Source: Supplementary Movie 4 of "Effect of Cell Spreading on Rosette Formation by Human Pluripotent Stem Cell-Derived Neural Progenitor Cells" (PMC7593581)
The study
The authors turn human pluripotent stem cells into a polarized monolayer of neural progenitor cells over 10 days, cut it with a roller tool into small, evenly sized pieces, and re-plate these as colonies on a Geltrex-coated surface. They then follow how the colonies form rosettes (cells arranged radially around a central lumen) and test what the actin network does in this.

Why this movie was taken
It is a magnified view of the edge of one control colony; companion movies show the whole colony and its center. The cells come from the 1196a human induced pluripotent stem cell line and stably express Lifeact-GFP, which labels F-actin. The single panel is grayscale and appears inverted, so darker means more signal. Imaging started 5 h after cutting and re-plating, one frame every 5 min; the printed clock (h:min) runs from 00:00 to 03:10. The scale bar is unlabelled; it is probably 50 µm, as in the matching figure panel.

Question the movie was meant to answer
What do cells at the colony edge, and their actin, do over these hours?

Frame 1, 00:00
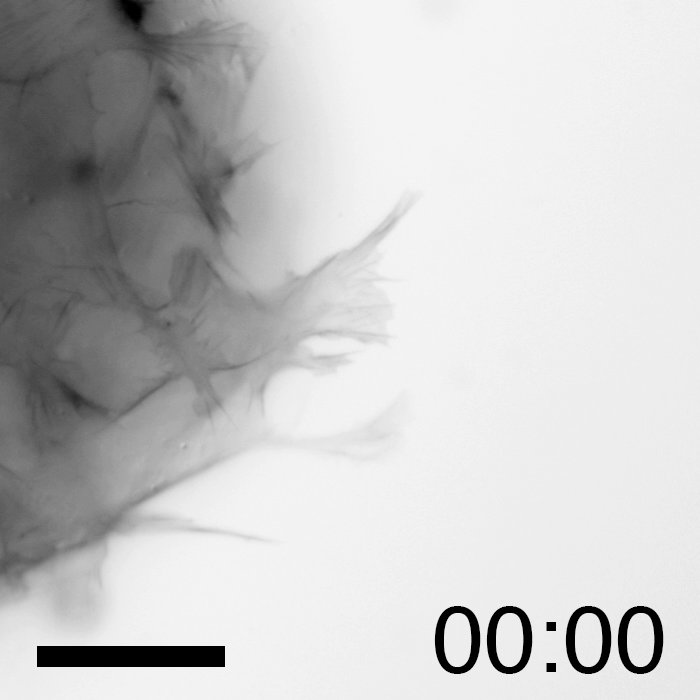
The neural progenitors at this colony edge have attached to the Geltrex and are already spreading outward, 5 h after the sheet was cut. In the parent monolayer these cells are polarized, with neighbours joined by apical junctions tied to actin and myosin. Cutting leaves the outermost cells with a free side. In other epithelia, such cells typically polymerize branched actin to push out lamellipodia, grip the matrix through integrin adhesions, and pull on it and on their neighbours through contractile actomyosin bundles. The movie asks how edge cells divide their actin between these tasks while the colony reorganizes toward rosettes.

One group of edge cells extends a broad, thin lamella that ends in a ragged fan ribbed with Lifeact-positive bundles, probably anchored at adhesions near their tips. Beside it, a fainter process flares at its end, and farther along the margin a cell holds out a single slender spike. Smooth, inward-curving edges lined with F-actin run between some protrusions, which suggests tension between anchored points. Short bundles point in many directions among the cells behind, so protrusion is not yet coordinated along the margin. The stronger signal deeper in the colony partly reflects its thickness, so it need not mean denser actin. A single frame cannot show which protrusions are advancing.

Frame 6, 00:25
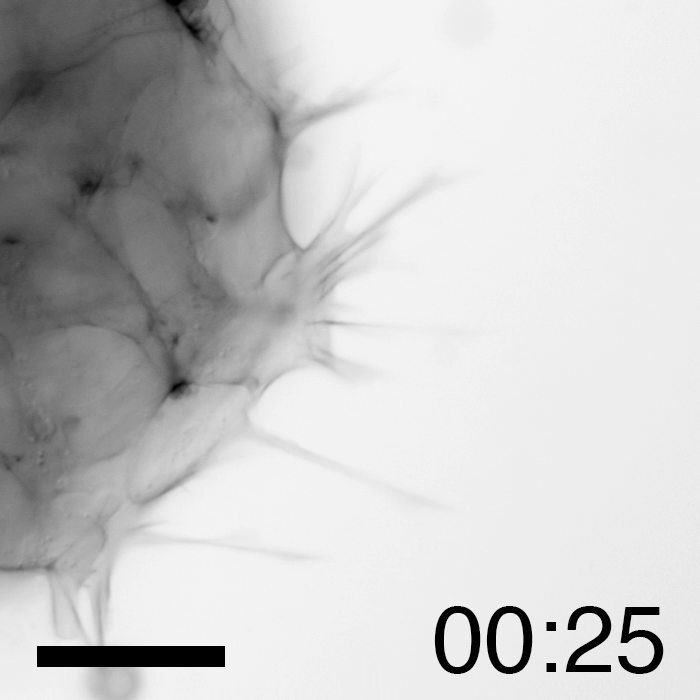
The edge cells are shifting from broad spreading toward tension: they withdraw the thin lamellar sheets but stay attached through narrow F-actin processes. By 00:10 the ragged fan splits along its bundles, and the web between them then recedes, mostly by 00:20, leaving separate spikes. The fainter process flares in a new direction before thinning to a strand. Some spikes are probably retraction fibres held by old adhesions, but a few reach beyond the original fan, so extension continues too.

Contraction probably drives this, as reduced branched-actin assembly alone would not easily explain the taut, F-actin-lined arc that forms between spike bases. Rounded bulges about 4–8 µm wide (if the bar is 50 µm) also swell along the upper margin at 00:15–00:20 and are nearly gone by 00:25. Their thin F-actin shells and short life fit pressure-driven blebs, which other cells retract within 1–2 min once a cortex reforms (PMC4632591). The margin nearby still moves out by about 3–5 µm, so the outline is evening out rather than simply shrinking. Behind it, scattered bundles give way to clearer cell borders, and a radiating actin cluster condenses into a dense focus where cells meet, consistent with junctional actomyosin tightening.

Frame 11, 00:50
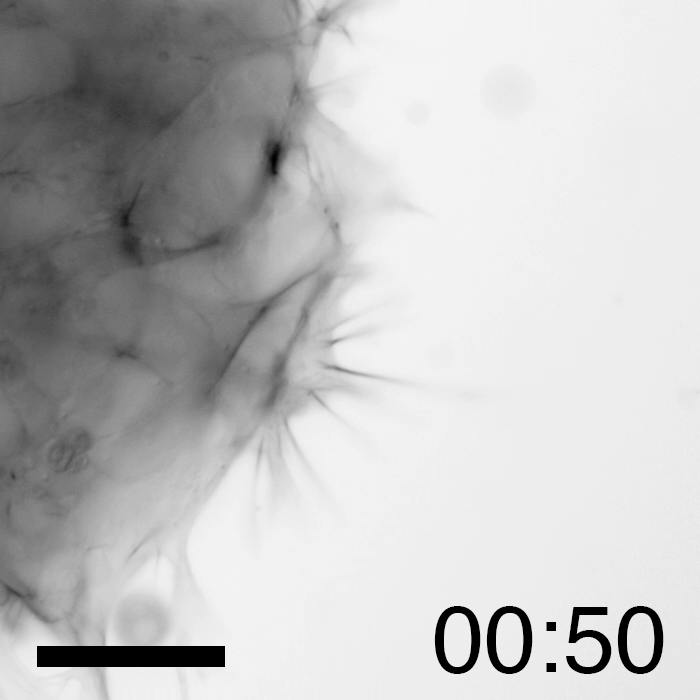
The edge is cycling between pulling in and pushing out, so the shift toward tension I described earlier was not one-way. The long lower processes thin and disappear by about 00:40, while thin sheets spread beside them and, by 00:50, give way to a fan of shorter spikes. The inward arc farther up is also bridged, and a new sheet extends beyond it by 00:50. Renewed branched-actin assembly probably drives these sheets, filling gaps and rounding the outline.

Behind the spikes, F-actin gathers into thick bundles running roughly along the margin by 00:45. These may be contractile borders of a narrow edge cell or the start of a shared cable that anchors the protrusions. A dense focus also forms near the base of the upper process and persists.

Deeper in, two junctional foci linked by an F-actin line draw to about half their separation by 00:35, consistent with actomyosin shortening that border. One focus then fades, so such tightening can be transient.

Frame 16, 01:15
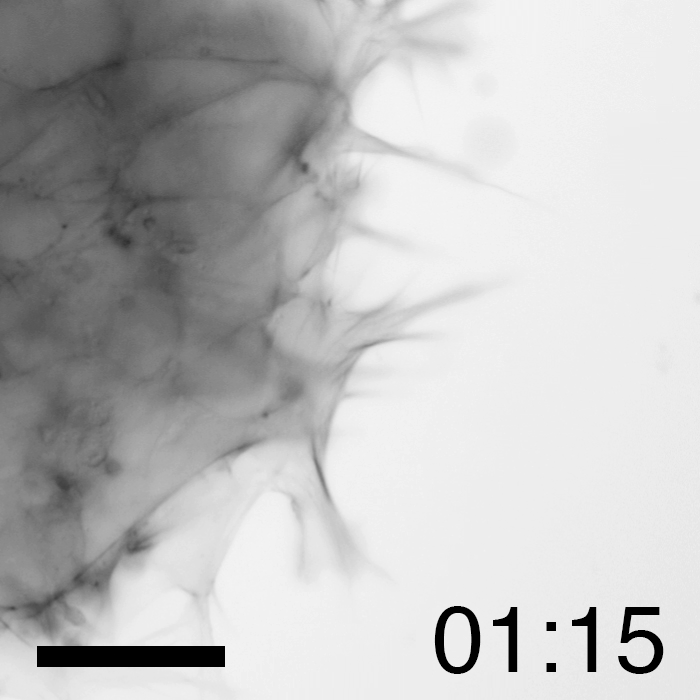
The edge cells are separating a thin, protruding outer zone from a contractile border behind it. Along the lower margin, F-actin patches at 00:55 and 01:00 give way by 01:10 to a nearly continuous line, which persists at 01:15 between the thick colony body and thin lamellae still anchored beyond it. Actomyosin bundling under tension probably builds this line. It seems to span more than one cell, as a shared cable would, but cell borders are unclear here.

The bundles I earlier suggested might start such a cable instead converge into one focus by 01:00–01:05, then disperse. As they do, the lower spikes consolidate into one stout process, which later forks, and a taut F-actin arc links its base to the processes above. The dense upper focus also fades after 01:05, while the sheet beside it is replaced by long, slender spikes. Edge actin is thus probably being redistributed, with attachments and tension repeatedly rebuilt. Small rounded bulges appear briefly at the lower margin at 01:05, possibly pressure-driven blebs.

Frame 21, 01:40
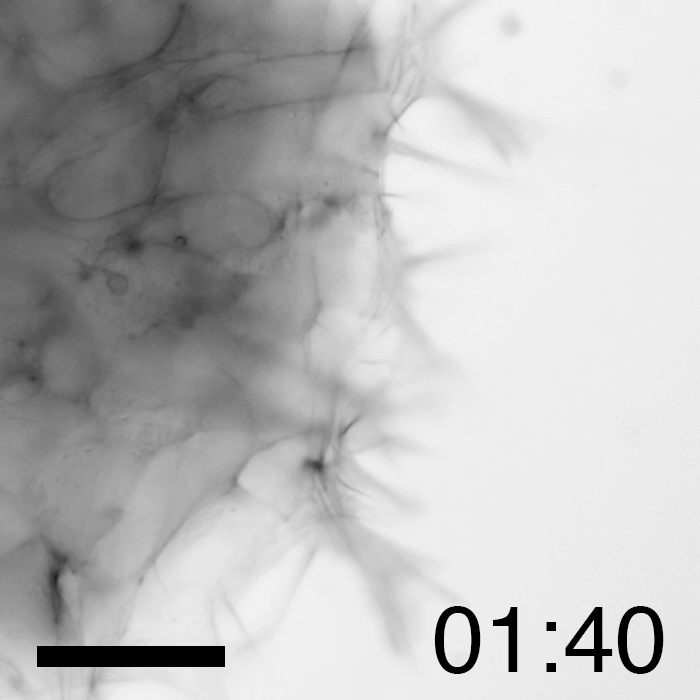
The edge cells are now winning ground: the upper and middle margin advances roughly 10 µm (if the bar is 50 µm), while a focus deeper inside moves much less, so the edge is spreading rather than simply drifting. Long spikes shorten by 01:25, and broader fans and short spikes follow. By 01:35 F-actin-lined borders frame pale, probably flattened cells behind the new margin. Renewed branched-actin protrusion could supply the sheets, with bundled actin reinforcing their edges.

Along the lower margin, the strong line fades by 01:25 and a thinner border reforms farther out, as thin lamellae partly fill the bay beyond it. This weakens my suggestion of a lasting shared cable; the line was at most a transient contractile border.

At the stout process, the taut arc splays into parallel bundles, which gather into a dense focus by 01:30, strongest at 01:35. Spikes still fan from it at 01:40, and an F-actin arc links it to a corner of the lower border. It probably pools tension from several anchors, perhaps through myosin pulling the bundles together.

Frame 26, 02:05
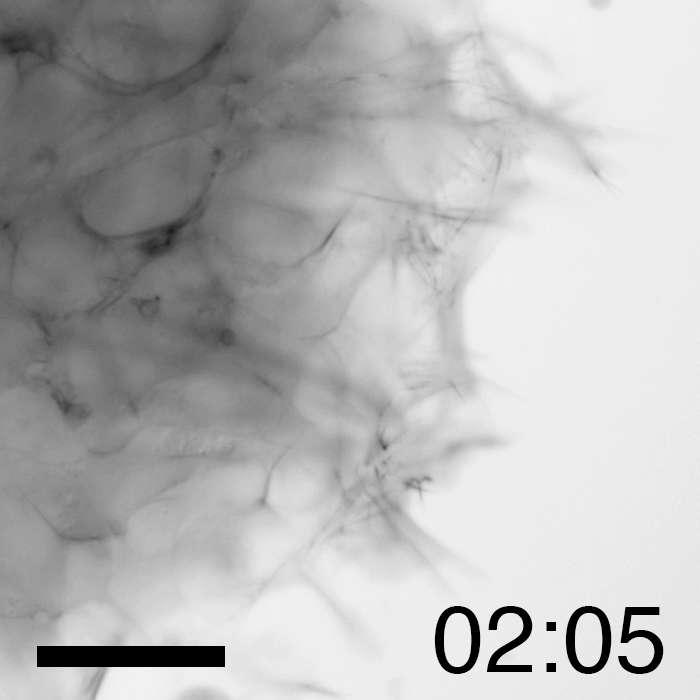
The edge cells keep gaining ground, and the cells behind now move outward with them. Recognizable outlines inside the colony shift by roughly 8–10 µm (if the bar is 50 µm), while the upper and middle margin moves about twice as far, so the outer cells are still spreading. In the companion whole-colony movie, debris beside the colony shifts by no more than about 3 µm and not in this direction, so stage drift does not explain the shared part. A continuous F-actin-lined border stays between pale edge cells, suggesting they advance while remaining joined.

The middle margin trades its spikes for a smooth inward arc by 01:50. This thickens into a band strung between two protruding corners, probably under tension. Farther down, the dense focus loosens by 01:45, F-actin lines a concave edge at 01:50–01:55, and a strong focus with fanned spikes reforms at 02:00. By 02:05 it has broken into small foci and short bundles as a thin sheet fills much of the adjacent bay. This supports repeated tension-building and release, probably through actomyosin gathering and adhesion turnover, followed by renewed protrusion. Along the lower margin, thin lamellae also spread beyond the earlier border.

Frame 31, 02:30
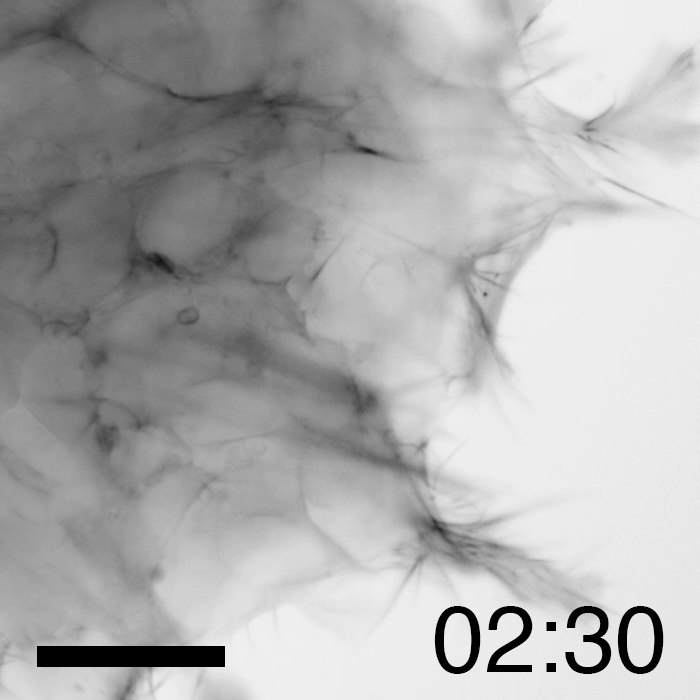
The cells around the lower bay pull their margin taut again, then resume protrusion. The thin sheet that had filled much of the bay is gone by 02:10, replaced by an F-actin-lined arc. Small dense loops on the arc at 02:15 may be collapsing ruffles. Short spikes sprout from it by 02:25, while the fan at its lower corner becomes ribbed. By 02:30 bundles converge there into a dense focus feeding a stout process. Foci also gathered nearby around 01:05, 01:35 and 02:00, each loosening before the next, so these cells seem to rebuild tension repeatedly as they advance; the loops at 02:15 fell between foci, so the spacing looks irregular.

The middle band splays into struts but moves only about as far as landmarks inside the colony, roughly 10 µm (if the bar is 50 µm), so independent spreading has paused there. The upper process instead reaches farther, fanning out beyond a new focus. Behind the edge, F-actin bundles strengthen along cell borders, some aligned toward the lower corner, probably passing edge tension inward.

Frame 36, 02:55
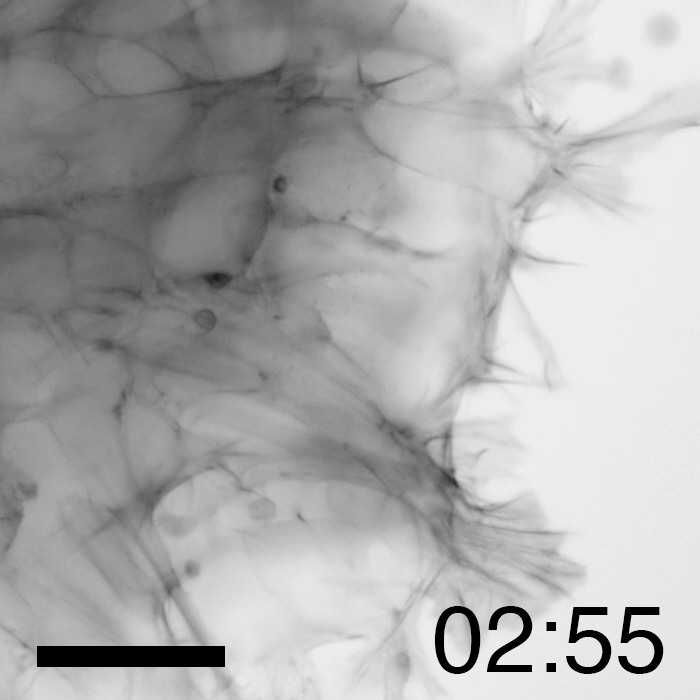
The edge cells advance into the bay while the F-actin at its lower corner gathers and opens out again. The margin lining the bay moves out roughly 8–13 µm (if the bar is 50 µm), against about 5 µm for landmarks inside, so the edge cells add local spreading to the shared movement. By 02:55 thin, ribbed sheets also reach from this margin into the bay. The corner's fan collapses into a few spikes as its focus peaks at 02:40. Spikes then reopen while density shifts onto a taut arc, and by 02:55 a broad ribbed fan spreads as the focus disperses. Contraction followed by adhesion renewal and branched-actin assembly could explain this fast turnover.

The middle struts gather by 02:45 into a band along the margin, joined to the corner through the arc; whether it crosses cell junctions is unclear. Behind the corner, long bundles increasingly converge toward the fan, supporting the idea that edge tension reaches inward. Below them, a curved F-actin border appears by 02:45 around a pale, probably flattened region, though focus may contribute.

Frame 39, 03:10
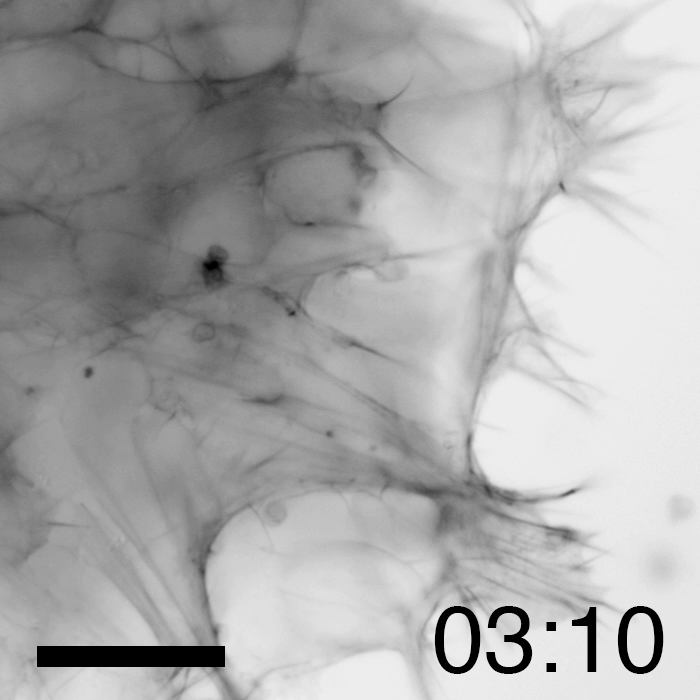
The edge cells pull their protrusions into a taut margin once more while keeping their strongest foothold. The thin sheets in the bay withdraw to a few fine strands by 03:00 and are nearly gone by 03:05. Meanwhile F-actin gathers into dense foci where the arc meets the corner, and these relax into a smooth arc by 03:10. The corner's fan stays spread and ribbed, and the bundles behind it still converge on it, so its adhesions probably hold against the contraction. The bay still advances about 5 µm (if the bar is 50 µm), mostly after 03:05.

Below the corner, the curved F-actin border becomes smooth and strong. Its flank farther from the corner sweeps roughly 8–20 µm across the pale lamella, while its crown advances only about 3 µm and landmarks inside barely move. Thicker cell bodies are probably following the lamella from that side as the border tightens. The upper process retracts its long arm by 03:05 and fans out in spikes. Deeper in, an F-actin-rich focus at a cell corner grows from about 30 to 45–50 µm² and becomes dense and lobed, perhaps a tightening junction or a dying cell.

Over these hours the edge spread by irregular, local cycles of protrusion and tension. Arcs, bands and foci kept being rebuilt, with no lasting cable resolved; testing myosin's role would need perturbation.

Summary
Neural progenitors at the colony edge spread by repeated local cycles of protrusion and tension. They probably grip the Geltrex through adhesions, push out sheets by branched-actin assembly and pull with actomyosin, though only F-actin is labelled. A broad fan at 00:00 withdrew to spikes by 00:20, as brief blebs swelled farther up the margin, and new sheets and spikes followed by 00:50. F-actin then built a border behind the lower lamellae (01:10) that faded by 01:25. From 01:40 the edge gained ground while arcs, bands and foci kept being rebuilt. By 02:30–03:10 long bundles converged on the lower corner, whose fan collapsed to a few spikes at 02:40 and then reopened and held, while a taut margin linked it to the upper protrusions. The middle margin ended roughly 55 µm farther out (if the bar is 50 µm). Interior landmarks moved less over several intervals, and in the companion whole-colony movie opposite margins move apart and the colony's area grows by about 65% by 03:00, so this is spreading rather than drift. Deeper cells also shifted and remodelled their F-actin borders, but I saw no clear rosette or lumen form here.

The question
Edge cells extend lamellae and spikes, retract many of them, and still move the margin outward. Their actin alternates between ribbed fans, spikes, smooth inward arcs and dense foci, and later also forms long bundles reaching into the colony. The movie answers clearly what the edge and its F-actin do: 00:00, 00:50 and 01:40 show changing protrusions and net advance, while 02:30 and 03:10 show the corner foothold and taut margin. It answers only partly how. Myosin, adhesions and forces are not labelled, individual cells are hard to trace, and one colony without perturbation cannot show that this activity drives spreading or affects rosette formation.

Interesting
First, long bundles converge on the lower corner (02:30–03:10), and its fan stays spread from 02:55 as neighbouring sheets retract. This could be a leader-like anchor passing traction inward. By contrast, undifferentiated pluripotent colonies are ringed by a contractile actin fence on large, stable adhesions (PMC6802214), whereas the arcs here keep being rebuilt. I am fairly sure of the alignment, less of the function. Traction-force microscopy, paxillin labelling and laser cutting of the bundles would test it.

Second, dense foci form and disperse at the edge within about 10–30 min, often before new spikes or sheets, with no regular period that I could detect. They may be contractile pulses followed by release. The turnover is clear, but the cause is uncertain and focus changes may contribute. Faster confocal imaging of myosin light chain, with and without blebbistatin, would test this.

Third, small F-actin-outlined round bodies, about 5–6 µm across, lie inside the colony. One can be followed from about 01:25 to 03:10, moving with the cells around it. That is far longer than blebs in other cells, which retract in 1–2 min (PMC4632591), so a large vesicle, or a fragment of a dying cell that a neighbour has engulfed, is more likely. I am unsure which. Membrane dye, dextran uptake and a caspase reporter would distinguish these.

